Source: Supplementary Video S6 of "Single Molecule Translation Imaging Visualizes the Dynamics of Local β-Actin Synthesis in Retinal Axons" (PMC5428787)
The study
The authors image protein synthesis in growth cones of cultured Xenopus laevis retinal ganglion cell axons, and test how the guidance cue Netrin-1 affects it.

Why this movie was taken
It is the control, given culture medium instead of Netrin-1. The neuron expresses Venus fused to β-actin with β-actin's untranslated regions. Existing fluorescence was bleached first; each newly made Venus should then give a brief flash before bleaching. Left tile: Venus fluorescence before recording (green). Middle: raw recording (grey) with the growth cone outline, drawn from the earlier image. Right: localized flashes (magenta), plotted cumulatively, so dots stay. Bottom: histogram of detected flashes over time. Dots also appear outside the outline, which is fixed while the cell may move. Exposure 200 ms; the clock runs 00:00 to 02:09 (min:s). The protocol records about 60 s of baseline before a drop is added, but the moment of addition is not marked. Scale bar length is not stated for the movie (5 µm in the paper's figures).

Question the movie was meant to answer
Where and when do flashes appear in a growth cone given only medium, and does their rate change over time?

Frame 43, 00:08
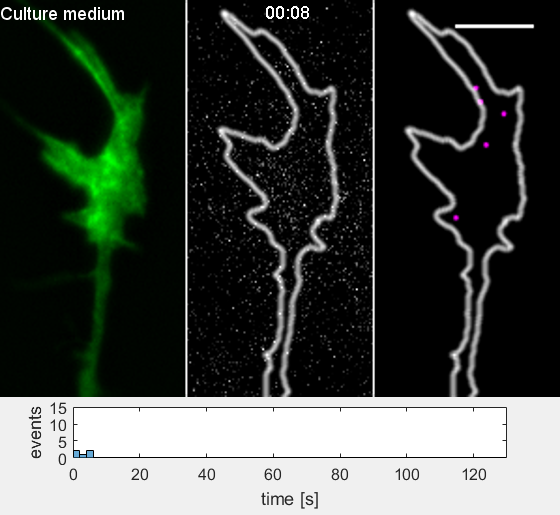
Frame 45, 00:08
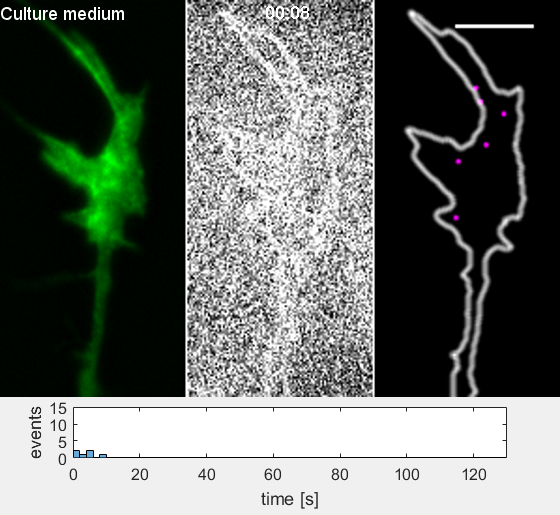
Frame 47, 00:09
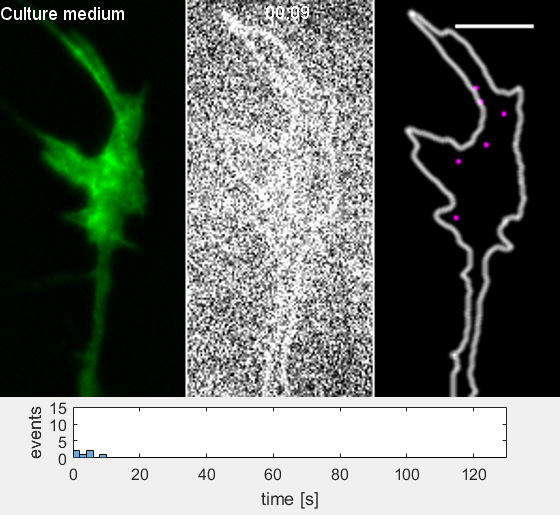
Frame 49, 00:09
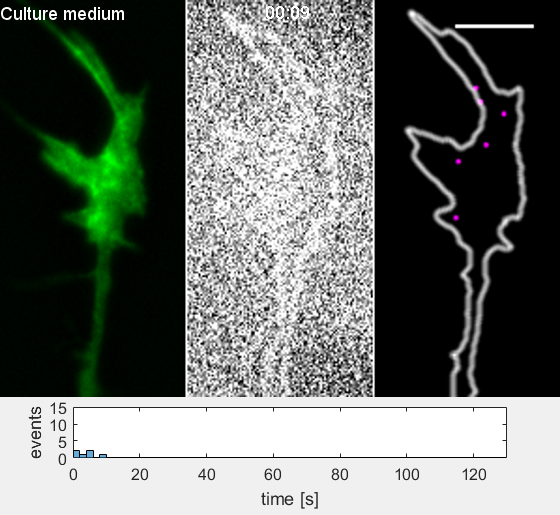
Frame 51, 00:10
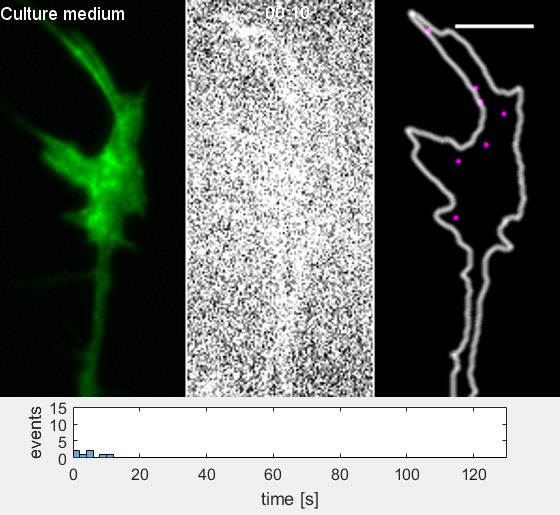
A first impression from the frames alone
Flashes favour one of two sibling extensions more than stored Venus-β-actin predicts. In the cumulative map, about 11 of 42 flashes inside the outline lie at the root of the longer extension, where the pre-bleach Venus pool predicts about 4. The shorter extension, predicted to hold about 5, has at most one, on its edge. The root flashes span nearly the whole movie (first 6 s, 00:26-00:31, 00:45-00:58, 01:24, 02:04-02:07), and at least 01:24 and 02:04 have sharp raw spots. One repeatedly counted molecule cannot explain that spread. Two branches of one growth cone may differ in β-actin mRNA or ribosome supply, or in capture of new actin by filaments, without any guidance cue. Such a bias could come before branch selection. Repeat counts, reawakened Venus and uneven focus could inflate it.

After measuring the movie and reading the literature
Protein-synthesis flashes cluster at one extension's root
In one control growth cone, 11 of 40 flashes taken as newly made actin lie at the root of the longer extension, where about 4 were expected, but whether the shorter extension is truly poorer depends on where its border is drawn and on a small image mismatch.

The tests that would decide this cannot be run here: no volume marker, mRNA label, later outline or second untreated forked growth cone is available. What follows is one cell.

The control growth cone has two forward extensions. Each flash is read as one new Venus-beta-actin. Of 40 merged events inside the outline, 11 lie at the root of the longer extension, where stored Venus predicts 4.1 and residual brightness 4.4. They are spread over two minutes and sharp raw spots back at least two, at frames 421 and 621. Allowing for the choice of place, p lies between 0.018 and 0.22.

The sibling comparison is fragile. The shorter extension's outer blade has none against 4.1, but with its root it has 6 against 6.5, and at matched distance from the branch point the sides have 8 and 9. Tested directly, long against short is 14:7, no different from stored Venus (p=0.40). Independent raw spots also show no deficit there: 4 and 4, or 11 and 17 at a lower threshold.

Image mismatch cuts the other way, and I report it against my reading. The dots fit the snapshot best when it is moved about 10 pixels left. Applying that makes the contrast 14:2 or 12:1, p mostly 0.002-0.06. But the shift was fitted to these same dots. Residual fluorescence supports 4-6 pixels at most, which gives 14:5 or 14:6, mostly not significant, and in the body it shows no displacement. I also tested whether flashes simply keep to the thick centre; they do not, relative to stored Venus.

Neither other movie repeats it. The puromycin cone's single arm is flash-rich, 20 of 43 against 12.8. The two long arms of the Netrin-1 cone are both poor, 2 and 1 of 68 against about 12 and 11. Supplementary Fig S3 shows no puromycin effect at baseline, so even the reading of baseline flashes as synthesis is not secured by this paper.

Fig 2a already plots this cone with its root spot and nearly blank shorter extension, without comment. The nearest opened paper, PMC5563073, reports cycloheximide-sensitive new actin at branch points in retinal arbors. Only unequal siblings would be new.

Verdict: a modest root cluster in one cell is seen; a sibling bias is undecided; synthesis, capture and branch selection are untested. Most likely this is uneven detection, movement and chosen regions in a small sample, but the root excess itself has no proven cause.

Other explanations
1. Branch-biased synthesis, about 12%. For: 11 of 40 at the root over 1-127 s; contrast grows under the larger shifts; new actin is known at branch bases. Against: one cell, no blocker, proximal parts equal, residual-supported shifts give mostly non-significant contrasts.

2. Capture or retention of diffusing actin, or reawakened Venus, about 18%. For: the puromycin cone's arm is also flash-rich (20 of 43 against 12.8); Fig S3 shows puromycin does not lower the baseline rate (p=0.57), so baseline flashes are not shown to need synthesis. Against: puromycin may act incompletely in growth cones (Fig 2c shows a partial effect under Netrin-1), and S7 received Netrin-1.

3. Chance alone, about 15%: place-corrected p 0.018 to 0.22.

4. False detections in bright background: minor. The tile is flooded around frames 43-57 and one long-arm dot (10.0 s, tip) falls there; density outside the cell is 0.28 against 2.07 per 1000 px inside.

5. One molecule counted repeatedly: rejected; merging takes 15 long-arm events to 14.

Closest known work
Nearest: PMC5563073 (opened at passages). Retinal axons in vivo: Venus-beta-actin recovers in hotspots at branch points and within branches, blocked by cycloheximide; RNA granules dock at bases of new protrusions. Same: reporter type, branch-base location. Differs: axon arbors and bulk recovery, not two extensions of one cultured growth cone. Left as new would be only unequal sibling extensions without an applied gradient, which is not established here.

PMC5428787 (source, opened): same cell mapped in Fig 2a; no sibling comparison.

PMC6139529 (opened at passages): beta-actin mRNA mainly central at baseline with occasional outward transport; a Netrin-1 gradient polarizes it through the 3'UTR. Differs in needing a cue.

PMC9804286 and PMC4556669: search abstracts only, not opened; neither abstract reports the comparison.

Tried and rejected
Central-ridge explanation (mine, first draft): rejected; edge distance matches stored Venus (17.2 against 18.2 px).

Registration as the whole explanation: rejected; root excess survives and the sibling contrast grows with the larger shifts, and residual in the body is not displaced.

Repeat counting: rejected.

Independent raw-spot detection: unmasked version dominated by the outline. Masked, threshold 80: 4 in the long root and 4 in the wide short region, which has more usable pixels (1357 against 840), 1 in the outer blade, 0 on the right flank. At threshold 60: 11, 17, 6 and 4. Many spots match no dot and only half the frames were decoded, so it is weak; it does not support a sibling deficit including the short root.

Failed or unusable runs: region counts with an unfilled outline, a syntax error, shift estimate in S5 (negative correlation).

